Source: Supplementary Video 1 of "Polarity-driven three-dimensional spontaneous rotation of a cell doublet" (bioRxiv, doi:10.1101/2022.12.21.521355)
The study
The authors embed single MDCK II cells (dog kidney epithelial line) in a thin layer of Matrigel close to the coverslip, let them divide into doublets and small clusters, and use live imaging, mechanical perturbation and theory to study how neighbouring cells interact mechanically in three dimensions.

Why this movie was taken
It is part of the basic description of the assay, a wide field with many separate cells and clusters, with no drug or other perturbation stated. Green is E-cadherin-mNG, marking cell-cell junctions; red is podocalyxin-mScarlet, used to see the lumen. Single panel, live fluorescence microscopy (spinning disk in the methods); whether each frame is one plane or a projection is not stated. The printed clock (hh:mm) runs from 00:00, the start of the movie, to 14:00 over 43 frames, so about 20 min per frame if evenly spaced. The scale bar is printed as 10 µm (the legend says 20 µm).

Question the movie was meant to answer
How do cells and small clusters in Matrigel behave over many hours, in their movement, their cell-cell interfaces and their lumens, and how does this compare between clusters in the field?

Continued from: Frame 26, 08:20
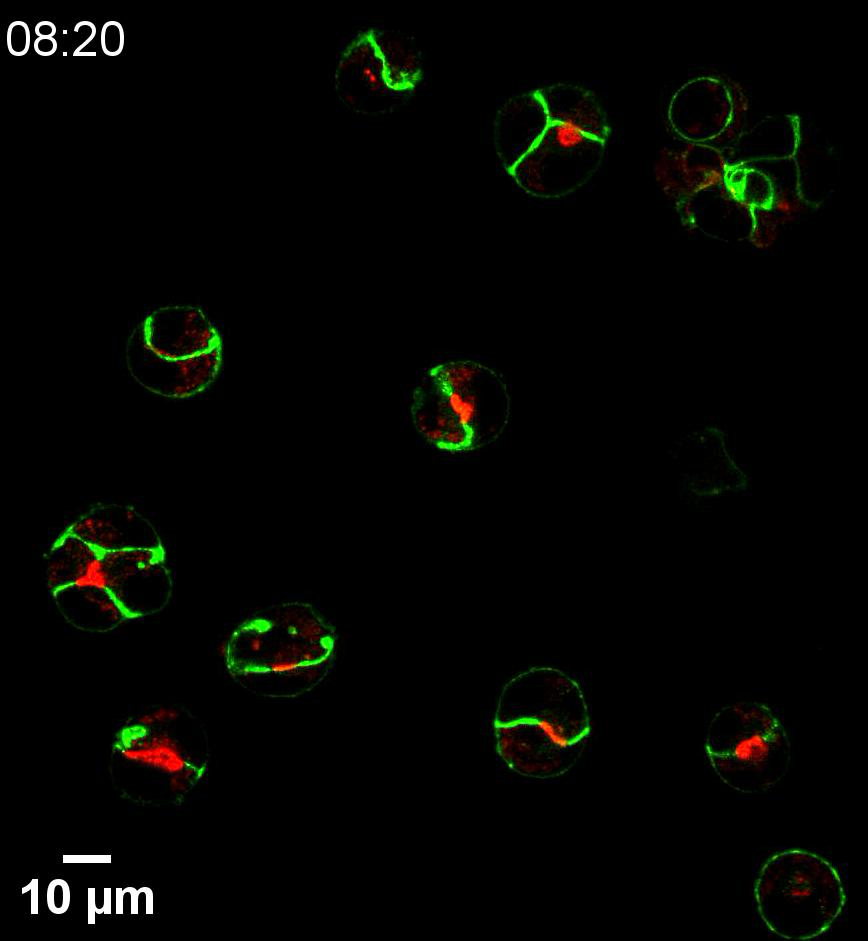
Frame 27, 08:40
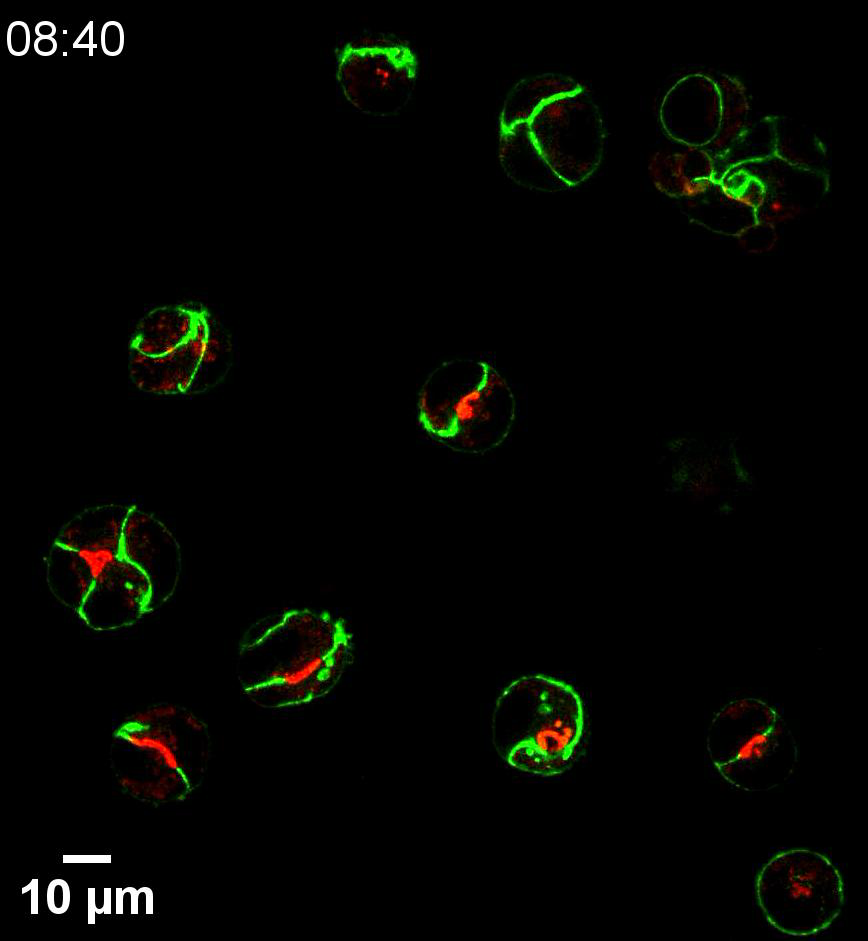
Rotation continues, and several clusters now clearly turn about tilted axes. The left cluster swung roughly 60–80° clockwise with podocalyxin held at its vertex, and the central doublet turned about 65° clockwise while keeping its S-shaped interface, so here the shape travels with the cells. The upper cluster turned about 50° counterclockwise with its Y intact, but its podocalyxin patch left the section.

The lower-middle doublet tilted most: its S became a broad E-cadherin crescent around a podocalyxin ring with neighbouring spots. Since the ring recurs, a small flattened lumen is again plausible, and I dismissed it too readily earlier. The lower-left podocalyxin instead narrowed to a curved band without a visible cavity, probably an edge-on section.

The cluster above the left one showed a single cup-shaped contact 20 minutes ago and now shows two contacts meeting near its surface. It already showed a three-way junction at 08:00, as expected after one of its two cells divided near 04:00, so the cup was one section through a cluster of three or more cells that is rolling. The cluster beside the lower-left doublet likewise shows two contacts, with podocalyxin on only one.

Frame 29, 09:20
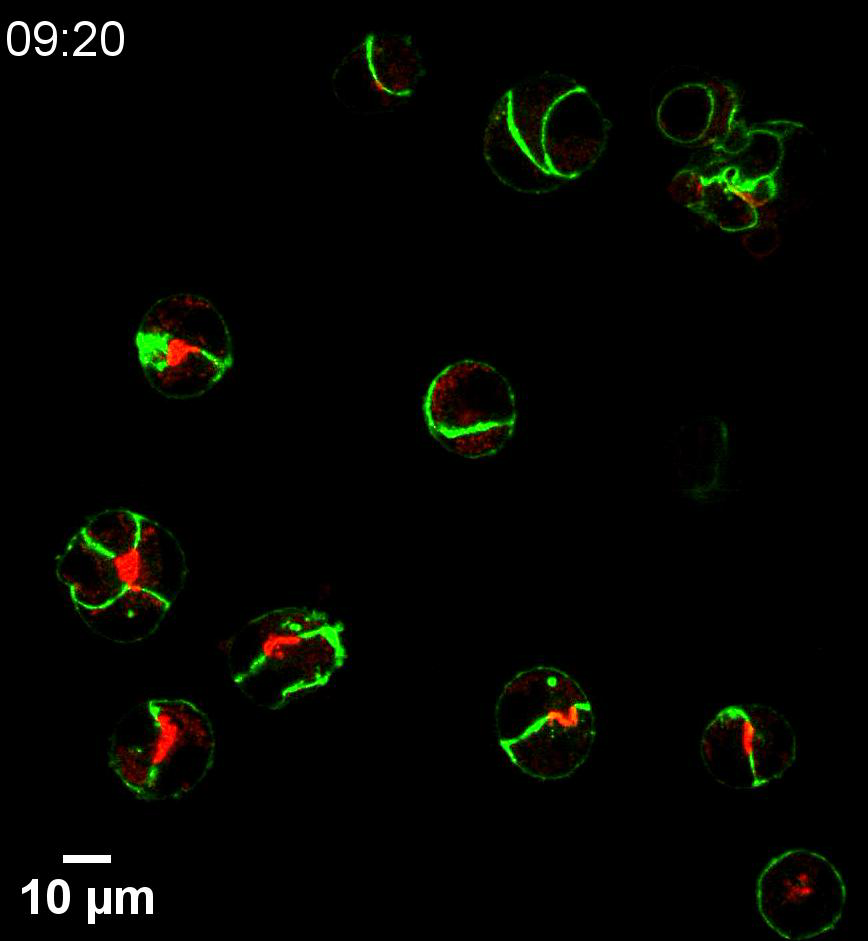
Each cluster keeps its own course of rotation, mixing in-plane turning with rolling out of plane. The central doublet turned about 60° clockwise, its E-cadherin interface changing from an S to a deep cup as podocalyxin left the section. The top pair turned roughly 120° counterclockwise; its compact podocalyxin patch has left the section, leaving only a faint trace on the contact. The lower-middle doublet also turned counterclockwise, by about 40° or more in the last 20 minutes, which favours a real reversal there, though tilt remains possible. Its podocalyxin changed from ring to lobed patch to folded band, so an open lumen is still unproven.

In the left cluster, turning clockwise, four contacts now converge on one enlarged podocalyxin site, where two separate vertices were visible before; a new section through a shared apical site is likelier than neighbour exchange. The upper cluster briefly showed two three-way junctions, so it contains at least four cells, not just three.

The lower-right sphere stays unchanged, with E-cadherin around its whole surface and central podocalyxin, as expected for a single cell lacking a partner to concentrate adhesion.

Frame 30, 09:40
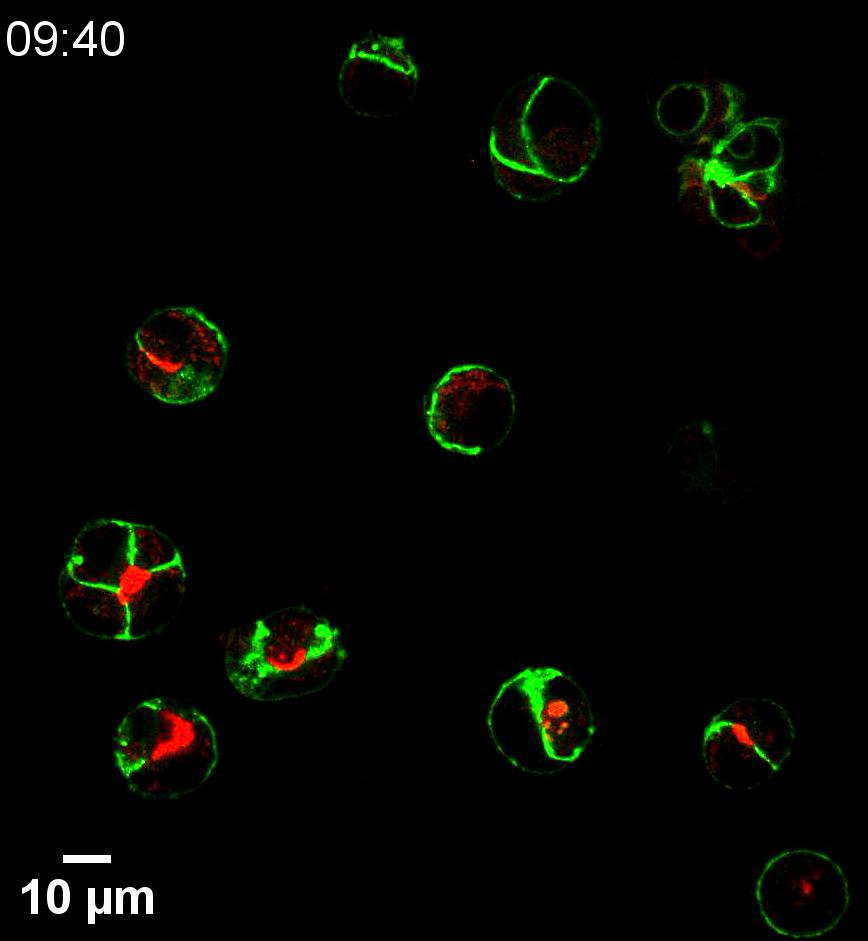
Rotation continues in each cluster's own sense, and the left cluster gives the clearest view yet of cells turning as a unit. Its four E-cadherin contacts, all meeting at one podocalyxin site, swung about 50° clockwise together. Four cells therefore keep their neighbours around a shared apical site, which strengthens the case against neighbour exchange. The lower-right doublet turned about 40° counterclockwise with podocalyxin fixed on its contact, and the upper cluster by a similar amount in that sense.

Other clusters mainly rolled. The central doublet's interface now hugs one side, so a single partner almost fills the section; this probably reflects tilt rather than engulfment. The lower-middle contact turned counterclockwise by perhaps 65° and broadened, again favouring reversal. Its folded podocalyxin band became one body with smaller spots, probably a lobed apical patch cut obliquely, though vesicles are possible.

The upper-right cluster drew its contacts into a dense E-cadherin knot without rotating coherently.

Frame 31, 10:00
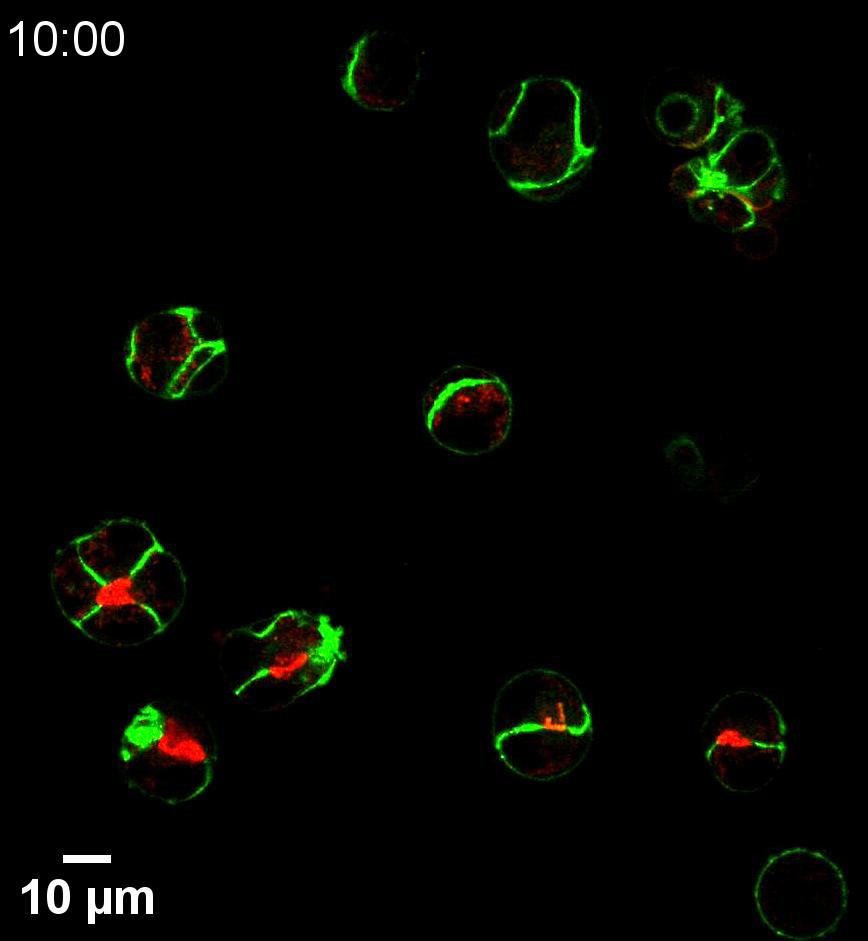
The pairs keep turning as units, each in its own sense. The top pair swung about 90° counterclockwise and the lower-right doublet about 35–40°, its podocalyxin still on the same half of the contact. The lower-middle doublet turned roughly 80° the same way, so its change of sense persists. Its contact, now edge-on, is again an S, and its podocalyxin forms a thin forked band with no cavity, suggesting folded apical membrane; the earlier rings may have been oblique cuts through it.

The central doublet turned about 45° clockwise, and its thick E-cadherin arc again separates two partners, confirming that neither engulfed the other. The left cluster's four arms fit a clockwise turn of about 50°, still meeting at one podocalyxin site.

Other clusters probably rolled: the one above the left cluster now shows a narrow profile wedged between neighbours, indicating at least four cells. The lower-right single cell's podocalyxin left the section while its surface E-cadherin stayed unchanged.

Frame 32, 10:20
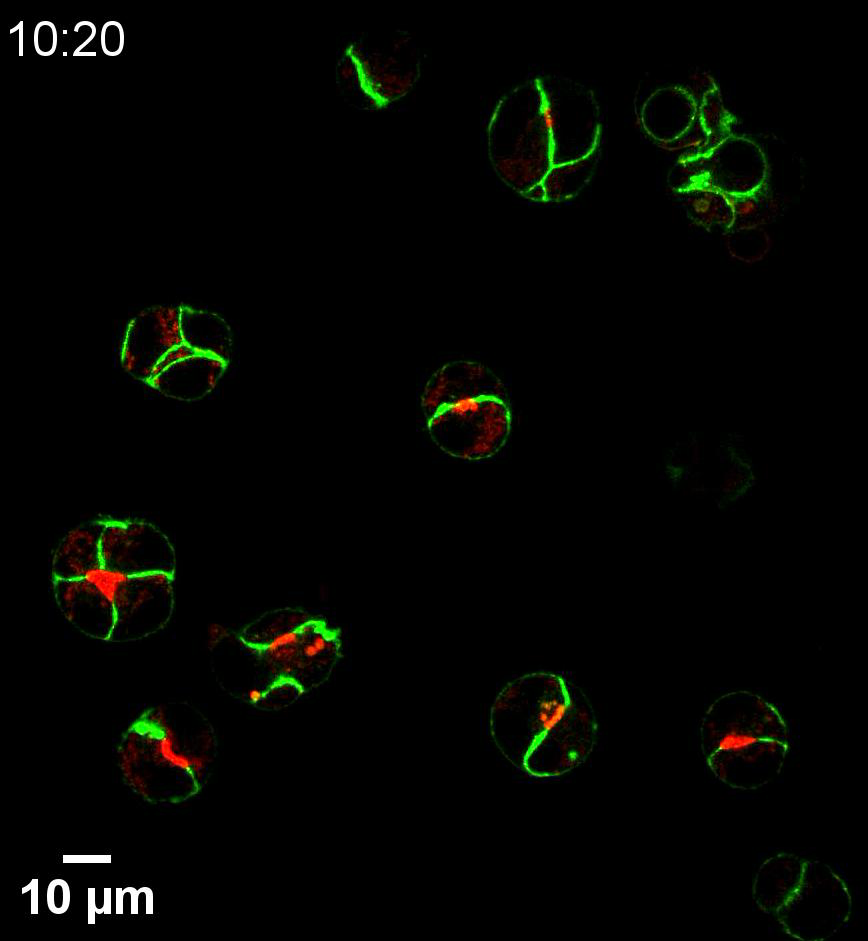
The lower-right single cell has divided: an E-cadherin contact now separates two unequal profiles with a notch between them, where one round outline stood 20 minutes earlier. Its smooth roundness and missing podocalyxin at 10:00 may therefore have reflected mitosis as well as section depth. The new contact is still faint and carries no podocalyxin, repeating the sequence in the top pair: adhesion first, apical patch later.

Older groups keep turning. The lower-middle doublet swung about 65° further counterclockwise, carrying its S-shaped contact with it, so its reversed sense persists; its podocalyxin is now a cluster of spots. The central doublet turned modestly clockwise, bringing podocalyxin back onto its contact, so that apical patch had only left the section. The left cluster's four arms fit another 45° clockwise turn.

The cluster beside the lower-left doublet shows a small cell under a cap-shaped contact and podocalyxin at several places, probably exposed by rolling. The lower-right doublet barely moved.

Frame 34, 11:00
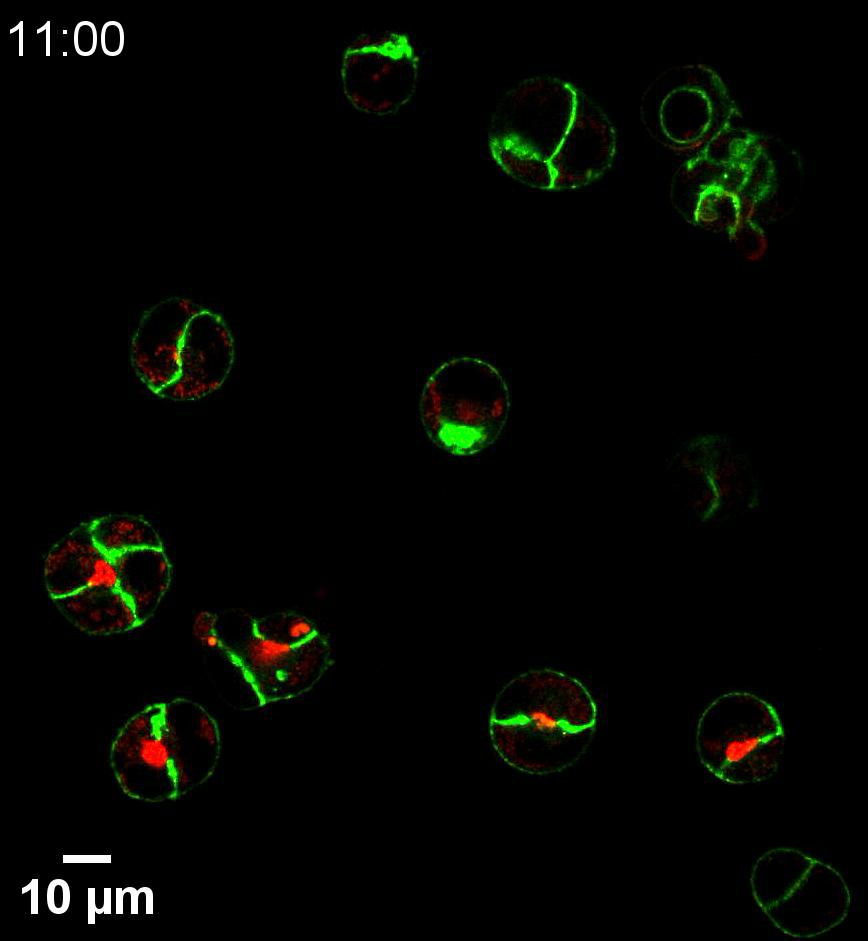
The newest pair, lower right, is settling from division into adhesion. The notch between its daughters disappeared within 20 minutes and they now share one smooth outline across a continuous, straight E-cadherin contact, probably because adhesion expanded the interface as the cells relaxed after mitosis. The pair has barely turned and its contact still lacks podocalyxin.

Older pairs keep rotating. The lower-middle doublet turned about 115° counterclockwise while its S unfolded into a nearly straight contact with podocalyxin still near its middle. Fast rotation therefore does not require a strongly curved interface in this section. The left cluster turned roughly 60° clockwise, the lower-left doublet about 25° clockwise, and the lower-right doublet about 20° counterclockwise.

Others rolled. The central doublet's contact moved toward one edge and became a broad E-cadherin patch, and the top pair's contact also shifted to the periphery. The cluster above the left one now shows a single S-shaped contact, so it could pass for a doublet despite its extra cells. The cluster beside the lower-left doublet is not round: two pale cells bulge from one end, outside E-cadherin contacts, while podocalyxin stays between the remaining cells.

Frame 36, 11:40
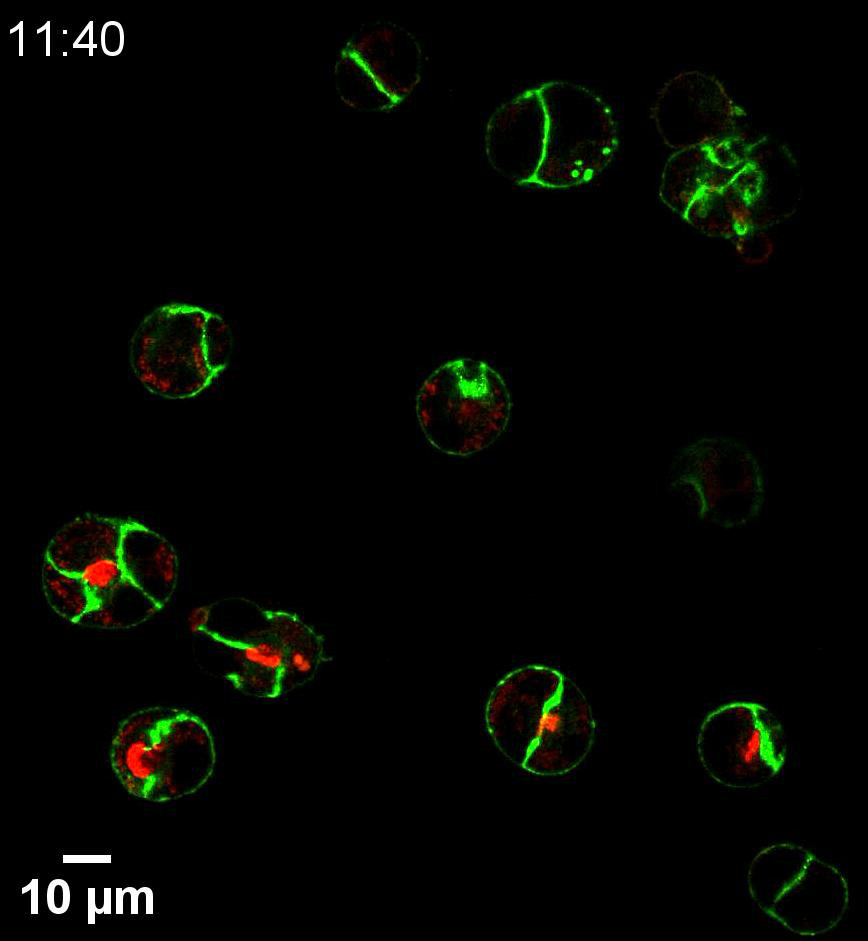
The central doublet now shows out-of-plane rolling clearly. Its broad E-cadherin contact lay on one side, left the section completely, then reappeared on the opposite side 20 minutes later. A contact plane tipping through the image plane would do this, and it need not be a full half-turn, because a contact lying flat above or below the section is hidden for a range of angles. The doublet's axis thus wanders, so its apparent changes of direction probably need no reversal of forces.

Other groups keep turning in plane. The left cluster's four contacts swung about 50° clockwise around one podocalyxin site, and the lower-middle doublet turned about 70° counterclockwise. The lower-left podocalyxin opened from a disc into a horseshoe, consistent with a tilting lumen, although no closed cavity has been in section since about 08:00, so partial collapse cannot be excluded. The cluster beside it passed through a grazing, punctate E-cadherin sheet; the pale bulging profiles at its end were already two at 11:00 and are now rearranged, so rolling is likelier than a new division.

The newest pair still barely rotates and lacks podocalyxin. Its contact brightened relative to its own free surface, suggesting further E-cadherin recruitment. The pair stays elongated, with at most a shallow furrow where the contact meets the surface, so its rounding up is incomplete.

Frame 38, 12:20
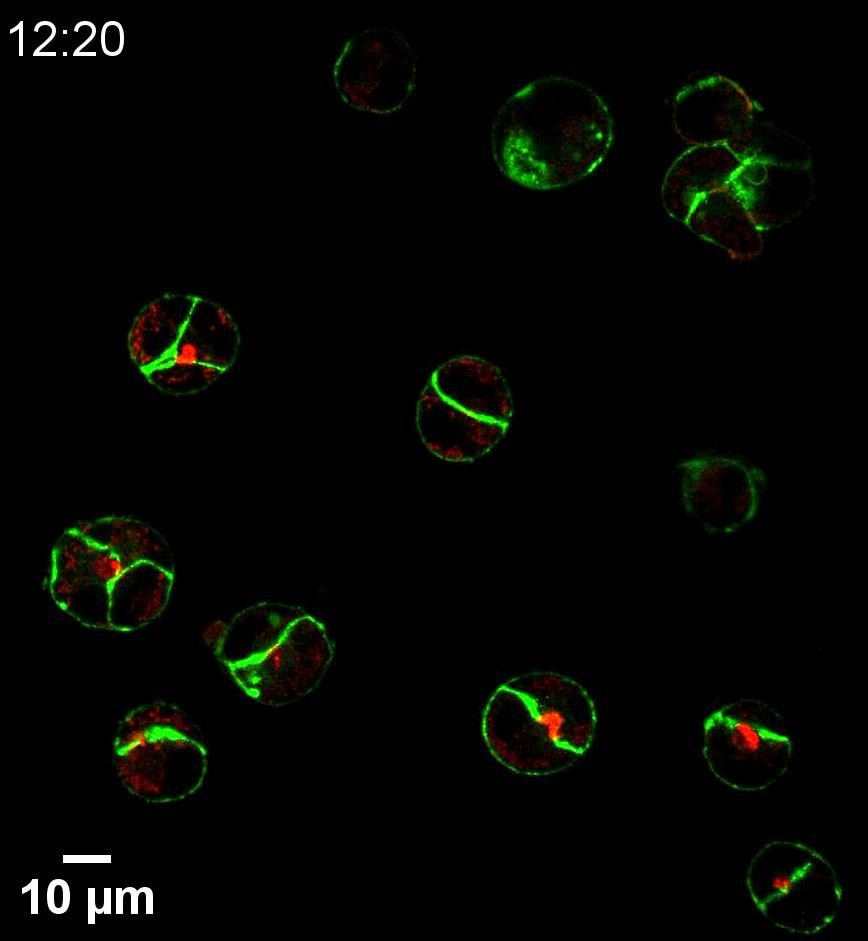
The newest pair, at lower right, has begun apical delivery. About two hours after division, a small podocalyxin cluster appears partway along the E-cadherin contact, where none was visible 20 minutes earlier. Because the pair has barely turned, arriving vesicles are likelier than tilt. Adhesion again precedes the apical patch, though more slowly than in the top pair, and before any obvious rotation.

Two irregular clusters are rounding up. The one beside the lower-left doublet has lost its bulging lobes and now looks like a smooth sphere with one main contact. The upper-right cluster's dense E-cadherin knot has loosened into contacts between broad cells under a smoother shared outline, and the long-lived closed ring beside it left the section at 11:40. Stronger adhesion or changed tension could round them; reorientation contributes.

Older groups keep turning. The lower-middle doublet swung about 75° counterclockwise while its gentle S deepened, keeping podocalyxin near mid-contact. The left cluster turned roughly 40–50° clockwise, the lower-left doublet also clockwise, and the lower-right doublet counterclockwise.

Others rolled. The central doublet's broad contact became a thick arc, then a thin edge-on line without podocalyxin. The cluster above the left one now shows three contacts meeting beside one podocalyxin site, so its neighbours probably share an apical site previously out of section. The upper cluster presents a grazing E-cadherin sheet, and the top pair's contact has left the section.

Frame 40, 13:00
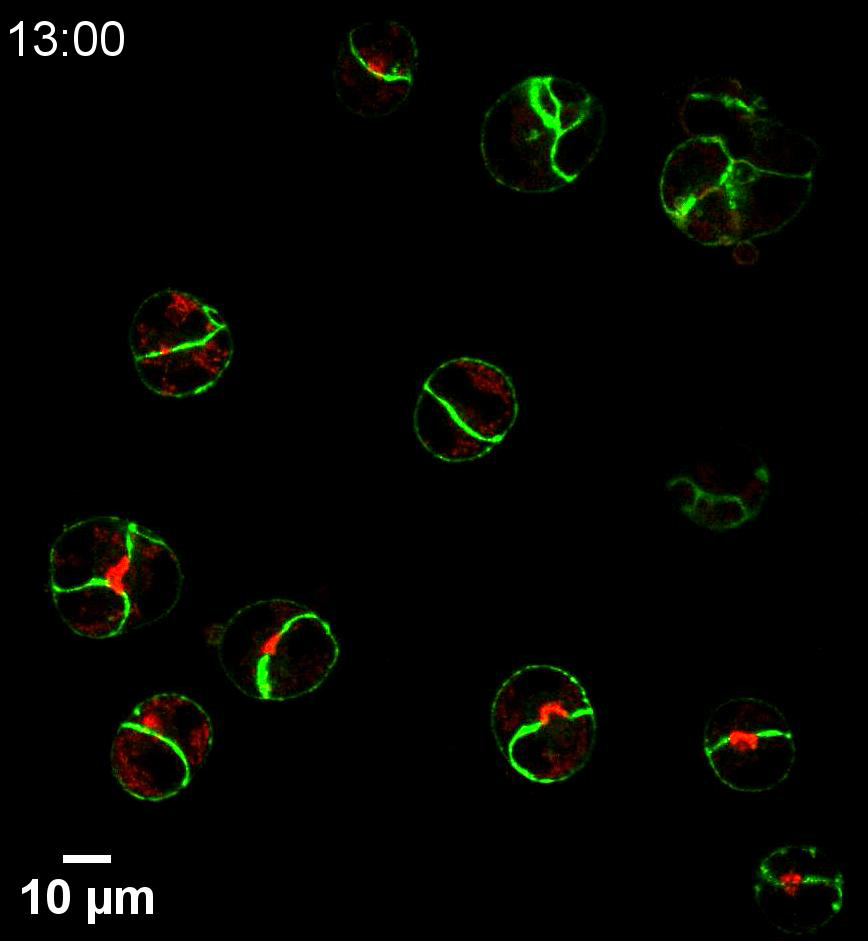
The newest pair has started to rotate, a little over two hours after division: its contact turned about 40° clockwise across both 20-minute steps, with a larger podocalyxin cluster still on it. Patch and turning appear in that order here, but the patch need not cause the turning. Both daughters may simply need to re-spread on Matrigel and re-polarise their actomyosin after mitosis. E-cadherin along the contact remains patchy.

The lower-middle doublet swung roughly 60–70° counterclockwise as its contact deepened into a hook around one partner, with podocalyxin arched over the bend. The left cluster turned about 75° clockwise around its shared apical site, so active turning still preserves its neighbours. The central doublet's contact angle barely changed, so it either slowed or turned about an axis hidden in this section; its contact is edge-on yet carries no podocalyxin patch.

The top pair rolled its contact back into view with diffuse podocalyxin beside it, the first bright apical signal there since about 09:00, which suggests that its patch lies just outside the section. Rolling probably also exposed the upper cluster's branched contacts and reduced the cluster above the left one to one main contact.

